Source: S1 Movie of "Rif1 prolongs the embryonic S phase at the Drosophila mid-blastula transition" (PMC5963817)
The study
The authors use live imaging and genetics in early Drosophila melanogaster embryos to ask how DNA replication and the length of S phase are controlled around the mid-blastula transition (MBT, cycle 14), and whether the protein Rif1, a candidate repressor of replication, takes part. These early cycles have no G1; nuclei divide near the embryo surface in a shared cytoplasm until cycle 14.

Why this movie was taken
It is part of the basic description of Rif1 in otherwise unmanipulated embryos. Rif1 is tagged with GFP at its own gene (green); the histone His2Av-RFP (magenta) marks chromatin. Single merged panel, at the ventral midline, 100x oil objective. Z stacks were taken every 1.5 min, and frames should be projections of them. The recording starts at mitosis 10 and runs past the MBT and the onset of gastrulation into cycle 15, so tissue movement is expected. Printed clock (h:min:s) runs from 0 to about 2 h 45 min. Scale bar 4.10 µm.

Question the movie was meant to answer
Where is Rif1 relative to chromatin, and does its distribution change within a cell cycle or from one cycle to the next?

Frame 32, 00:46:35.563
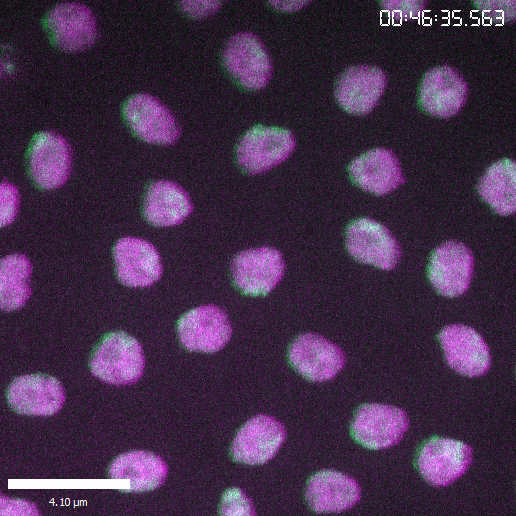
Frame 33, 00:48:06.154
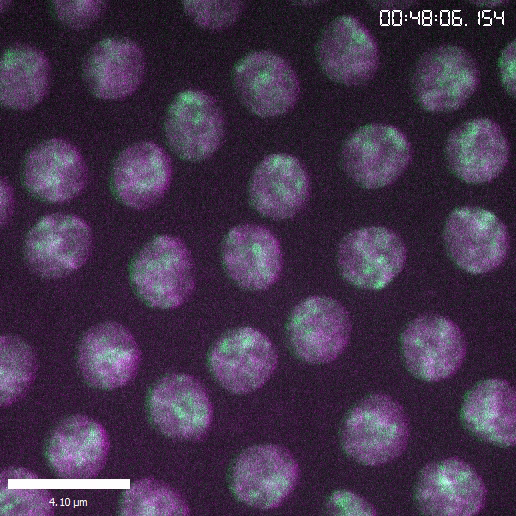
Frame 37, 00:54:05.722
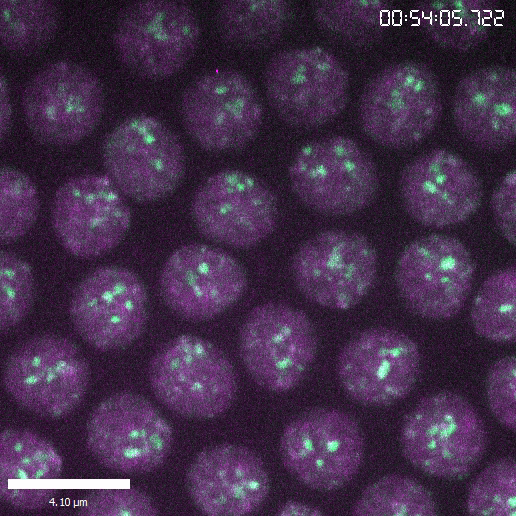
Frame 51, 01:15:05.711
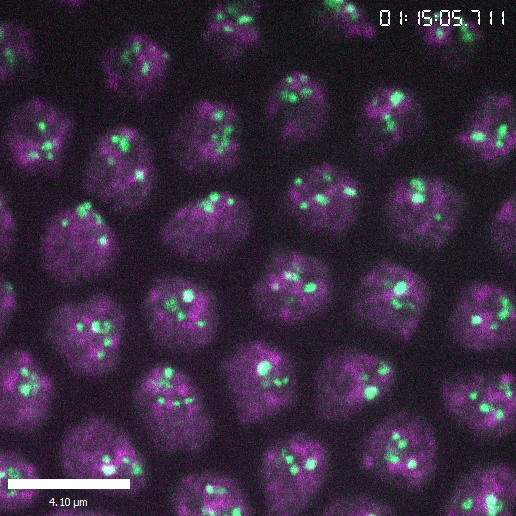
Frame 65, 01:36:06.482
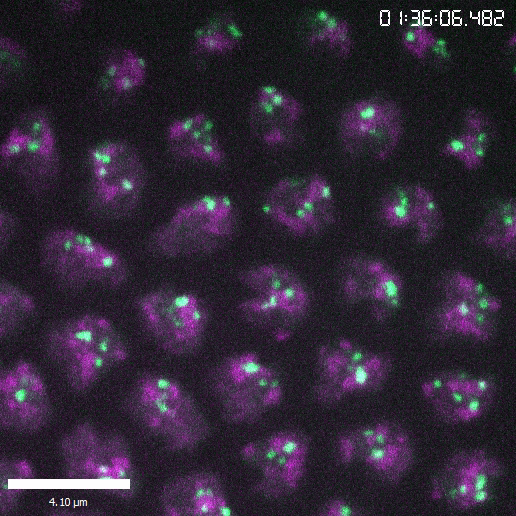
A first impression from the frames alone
First Rif1 loading changes from near-even coverage in cycle 14 to a polar cap in cycle 15. Seen in frames: about 90 s after anaphase 13, Rif1 covers small, compact nuclei almost evenly and becomes patchy only at 48:06. After mitosis 14, similarly small new nuclei already concentrate Rif1 in a cap at one end, with much less over the rest. Established knowledge: constitutive heterochromatin (HP1, H3K9 methylation) matures during the long cycle 14. Inference: in early cycles Rif1 may load on all chromatin and then be pruned, whereas after cycle 14 inherited heterochromatin marks may direct it to satellites from the start. That would change how target sites are chosen, as well as how long Rif1 stays. Caution: exact age after anaphase, nuclear orientation and available Rif1 all differ between the two cycles.

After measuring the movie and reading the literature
Rif1 loads at one pole in cycle 15
The replication repressor Rif1 first coats newly divided chromosomes almost evenly at the start of embryonic cycle 14, but favours the end of the nucleus that led its movement at the start of cycle 15; the change is real, and the source paper already reports it with the same proposed explanation.

The causal part of this finding, that inherited heterochromatin marks direct Rif1, cannot be tested in these movies, and I found no published test. The visible part is real but already in the source paper.

Drosophila nuclei entering cycles 14 and 15 have no G1, so late-replicating satellites must be marked as mitosis ends. The first reader saw Rif1 spread over newborn cycle 14 nuclei but capping one end of cycle 15 nuclei, and warned that ages might differ.

In S1, matched to anaphase within one frame, all 6 cycle 15 daughters had an end-to-opposite-end Rif1 ratio of at least 2.74, whereas none of 22 cycle 14 nuclei exceeded 1.78. Size was similar, dimming cycle 14 pixels changed nothing, and histone was only weakly polar. In 10 of 10 cycle 15 nuclei from S1 and S4 the bright end pointed away from the sister, the side that leads in anaphase. At 20-s steps, 4 of 4 cycle 15 nuclei in S4 were at 2.0 or more when first measured, against 3 of 146 cycle 14 nucleus-frames in S2.

S3, with both cycles in one recording, is less clean. Before PCNA entry the difference is small and overlapping (1.70, n=9; 1.41, n=53; p=0.016). After it, with the same filter, cycle 15 is 2.58 and cycle 14 1.62, but cycle 14 rises to 1.76 by 10 min, with 14 of 74 nuclei reaching the cycle 15 lower quartile. The fair statement is an early bias that is amplified, not a full cap from the start. A less polar cycle 15 nucleus (1.79) also exists in S1.

Marks made in cycle 14 fit the timing. Against HP1a itself, Rif1 arrives slightly earlier. Merging of satellites into one chromocenter and Rif1-PP1 feedback (PMC9245680) could also shape the cap. 'Pruning' in cycle 14 was not separated from dilution or redistribution.

The paper sets the two transitions side by side in Fig 3A and 3B, writes that the character of initial binding 'changes between anaphase 13 and anaphase 14', and proposes that methylation and HP1 might guide it. Fig 1D shows the caps from the S1 series; S2 Fig B shows one before PCNA. S1 Fig and Fig 5 add no test. What I add is numbers on few nuclei, so it should score low.

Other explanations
1. Clustering: satellites are dispersed in early cycle 14 and merged in a chromocenter by cycle 15 (paper), so equal affinity could look more polar. For: the cap is on the leading side in 10 of 10. Against: cycle 14 masses are also fine-grained at first, and centromeres should lead in both anaphases (established knowledge). Untested directly; 30% as main cause.
2. Kinase/Rif1-PP1 feedback: PP1-binding-defective Rif1 is recruited less to the cycle 15 chromocenter (PMC9245680). Fits amplification; 15% as main cause of the initial bias.
3. Age mismatch: against, S1 matched nuclei (6 vs 22) and 20-s movies. For, cycle 14 polarity rises with time in S3 (1.41 to 1.76), without reaching the cycle 15 median. Under 5% as a full account; may inflate the S3 post-PCNA gap.
4. Orientation: cycle 14 nuclei may be seen end-on later. Their spindles look in-plane in late anaphase 13 and the ratio is low then; 5%.
5. Less available Rif1 in cycle 15 (36 vs 77 display units): pixel dimming makes no cap, but a biological dose effect is untested; 10%.
6. Display, bleaching or channel shift: under 3%.
Rivals overlap and figures need not sum to 100.

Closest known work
PMC5963817 (source, opened): same observation, same cycle comparison, same proposed explanation; shows images where I add ratios. PMC9245680 (opened passages): wild-type cycle 15 chromocenter 'rapidly recruits Rif1'; PP1-binding-defective Rif1 recruited less; tests PP1, not the cycle 14/15 difference. PMC11217351 (word search only, a check, no match for Rif1 or late replication): abstract reports inherited H3K9me3 organising early heterochromatin. PMC7349278 (search abstract only): Rif1 mutants in polytene chromosomes; no first-loading comparison. Left as new: only numbers.

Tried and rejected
Age mismatch (S1 matched, S2/S4 20-s steps, S3 PCNA entry); dimness (frame 32 scaled to 45% with noise: 1.44); chromatin density (histone 1.22); older cycle 14 catching up (S1 to frame 35; S3 to 10 min, a check: medians rise but stay below cycle 15). My first S3 comparison filtered only the cycle 15 group by CV; repeating with the same filter in both narrows the gap (1.62 rather than 1.52) but keeps it. Filtering S3 frame 1 by CV leaves 9 of 53 cycle 14 nuclei with median 1.88, above the unfiltered cycle 15 1.70, so some cycle 14 nuclei are as polar before PCNA entry. First automatic S1 cycle 15 segmentation picked up prophase and G2 fragments and was replaced by hand-matched daughters. Searches for a loss-of-mark test found none; the cited Eggless/SetDB1 and TALE-light papers did not appear and were not read.

